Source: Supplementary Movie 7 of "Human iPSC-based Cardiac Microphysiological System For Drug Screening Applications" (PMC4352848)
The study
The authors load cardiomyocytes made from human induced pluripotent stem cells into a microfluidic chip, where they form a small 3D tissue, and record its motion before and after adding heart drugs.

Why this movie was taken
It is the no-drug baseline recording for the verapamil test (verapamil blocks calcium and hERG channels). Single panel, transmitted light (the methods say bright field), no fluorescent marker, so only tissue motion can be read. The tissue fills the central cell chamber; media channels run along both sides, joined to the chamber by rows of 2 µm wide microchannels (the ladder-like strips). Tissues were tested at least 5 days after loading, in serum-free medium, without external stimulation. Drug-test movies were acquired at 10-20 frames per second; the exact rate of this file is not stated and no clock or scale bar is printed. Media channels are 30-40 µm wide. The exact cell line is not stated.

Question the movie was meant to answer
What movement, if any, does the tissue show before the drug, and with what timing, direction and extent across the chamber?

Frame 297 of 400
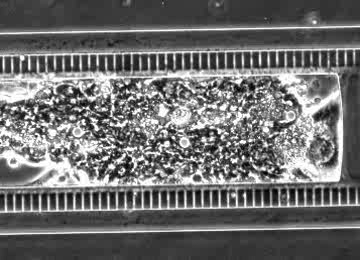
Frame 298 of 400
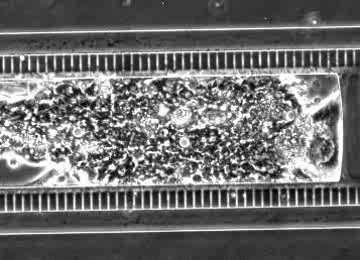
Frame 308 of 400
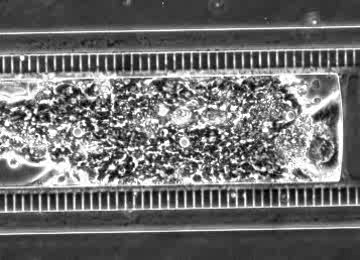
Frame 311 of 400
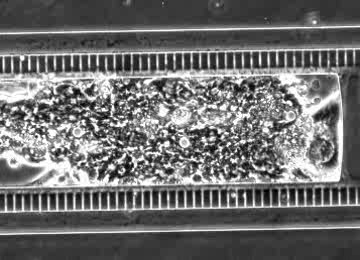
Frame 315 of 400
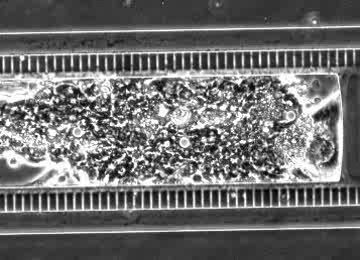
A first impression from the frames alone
Uneven rhythm falls into two interval classes that come to alternate short and long. Seen: the logged onsets near 238, 248-249, 262, 275, 284, 298, 307-308, 321-322 and 331 give intervals of about 10-11, 13-14, 13, 9, 14, 9-10, 14 and 9-10 frames. They cluster near 9-10 and 13-14, with almost nothing at 11-12, and from 275 to 331 they alternate short and long. The kymograph shows the same widening and irregularity of the beat marks. Long intervals are about 1.4 times the short ones, not twice, so simply dropping a beat of a constant pacemaker does not explain them. Established: two competing pacemaker sites, a pacemaker that is periodically reset, or exit block with progressive delay can each give a paired rhythm with pauses shorter than two cycles. Inference: the tissue may have switched briefly to a second pacemaker mode and then returned, within an untreated baseline. Only about eight intervals are involved, so the alternation could be chance.

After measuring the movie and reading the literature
Undrugged heart tissue briefly pauses between some beats
In one no-drug recording of one small human heart tissue, 4 of 39 rest-to-beat intervals, all close together, are about 40% longer than the rest, after which the regular rhythm returns; the cause cannot be read from the movie.

Heart cells grown from stem cells beat unprompted because some of them fire spontaneously. The first reader saw the rhythm split into two kinds of interval that alternate. Half of that holds.

What fails: the alternation has p = 0.5, and the 'short' intervals are simply the normal ones. What holds: 4 of 39 intervals in this one tissue are long, 13.2-14.0 frames against 9.0-10.5 for the other 35, with none between. All four fall within frames 248-321; then the old rhythm returns. Clustering gives p = 0.004, chosen after looking. So the tissue paused four times; it is not shown to have switched rhythm.

Missing tests matter. There are no timestamps, no electrical or calcium signal, and no second untreated recording. A camera fault restricted to four diastoles is therefore possible, though the tissue keeps relaxing through the pauses and contractions keep their width. Extended-diastole frames are more alike than ordinary late-diastole frames, as quiet tissue should be, but no frame is a duplicate. I put real tissue behaviour at about 80%.

The cause is untested. A plainly missed beat would need twice the normal interval, and 0 of 4 pauses reach that. A second firing site, a blocked fast pacemaker and a hidden resetting beat all remain open. Spread across the tissue looks alike after pauses, but this frame rate could hide a difference, and 1 of 4 post-pause displacement maps is slightly unusual. The hidden 4.6-frame clock is no better than shuffled data. My search for a small local twitch cannot count: it missed all 17 movements I inserted as a test. Larger beats after a pause, a sign of rest between beats, appear in only 2 of 4.

Of five other movies, none repeats discrete pauses with return to one rate. One, apparently the same chip after verapamil, is irregular throughout; drug and tissue cannot be separated.

The paper calls baseline beating consistent, reports arrhythmia only at higher verapamil, and plots mean rates. Figures 1-4, Supplementary Figures 1 and 3 and the supplement text do not show this episode. Untreated stem-cell cardiac clusters are already known to beat variably; PMC6773847 is nearest. What is left is one further example, useful mainly as a caution that this 40-beat baseline contains its own irregular stretch.

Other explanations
Mechanisms, none tested adequately; probabilities are judgement.
1. Second pacemaker site, 15%. For: two interval groups. Against, weakly: activation fractions look alike and 3 of 4 displacement maps are ordinary. Delay across the field is probably under a frame (inference), so the test has little power; the frame-274 map is marginally different.
2. Exit block of a fast hidden pacemaker (2:1, 3:1), 15%. A 4.6-frame period leaves up to 0.62 frame error; shuffled intervals fit as well in 60% of trials.
3. Concealed early beat that resets the pacemaker, 20%. The extra 3.9 frames would place it near the end of contraction (inference). I first used the lack of a local twitch as evidence against; I withdraw that. Injected local movements (20% and 50% blend in a 24 px patch) were detected in 0 of 17 frames, so the test cannot exclude one.
4. Unspecified pacemaker slowing or other, about 30%.
5. Simple dropped beats of a steady pacemaker: predicts about 19.4 frames, observed 13.2-14.0. Rejected for 4 of 4.
6. Recording or timing artefact, or another non-biological cause, about 20%: checks argue against; timestamps missing.

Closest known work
Nearest opened: PMC6773847 (passages). Untreated hESC (21) and hiPSC (19) beating clusters show beat-rate variability; hiPSC mean CV 0.030; most Poincare plots ellipsoid with 'very few' exceptions. Same: irregular untreated beating. Differs: electrode data, embryoid bodies, no two-group pauses in the passages read; here CV is 0.125.
PMC8920264 (passages): pacemaker region moves between beats in 2D stem-cell cultures. Differs: spatial electrode data.
PMC4452796 (passages): rat monolayers, video interval SD 0.19-0.29 s, several activation sites in 30 s. Differs: rat, 2D.
PMC8802108 (passages): aminophylline, fast episodes alternating with pauses over 3 s. Differs: drug-induced.
PMC8178324, PMC9135279: search listing only.
Left as new: only this one example, four clustered pauses of near-equal length in one untreated 3D chip tissue.

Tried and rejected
Alternation (p = 0.5) and a hidden 4.6-frame clock (60% of shuffles fit as well). Whole-frame duplication and chip drift. Stronger beats after pauses as a general rule (2 of 4 only). Local-twitch search: withdrawn as evidence because injected movements were found in 0 of 17 frames. Mild 9/10-frame alternation before frame 240: probably sampling of a fast upstroke (inference). Diastolic PC2 peaks near frames 261-321 also occur at frames 6 and 65 and probably reflect upstroke leaking into the resting image (inference).

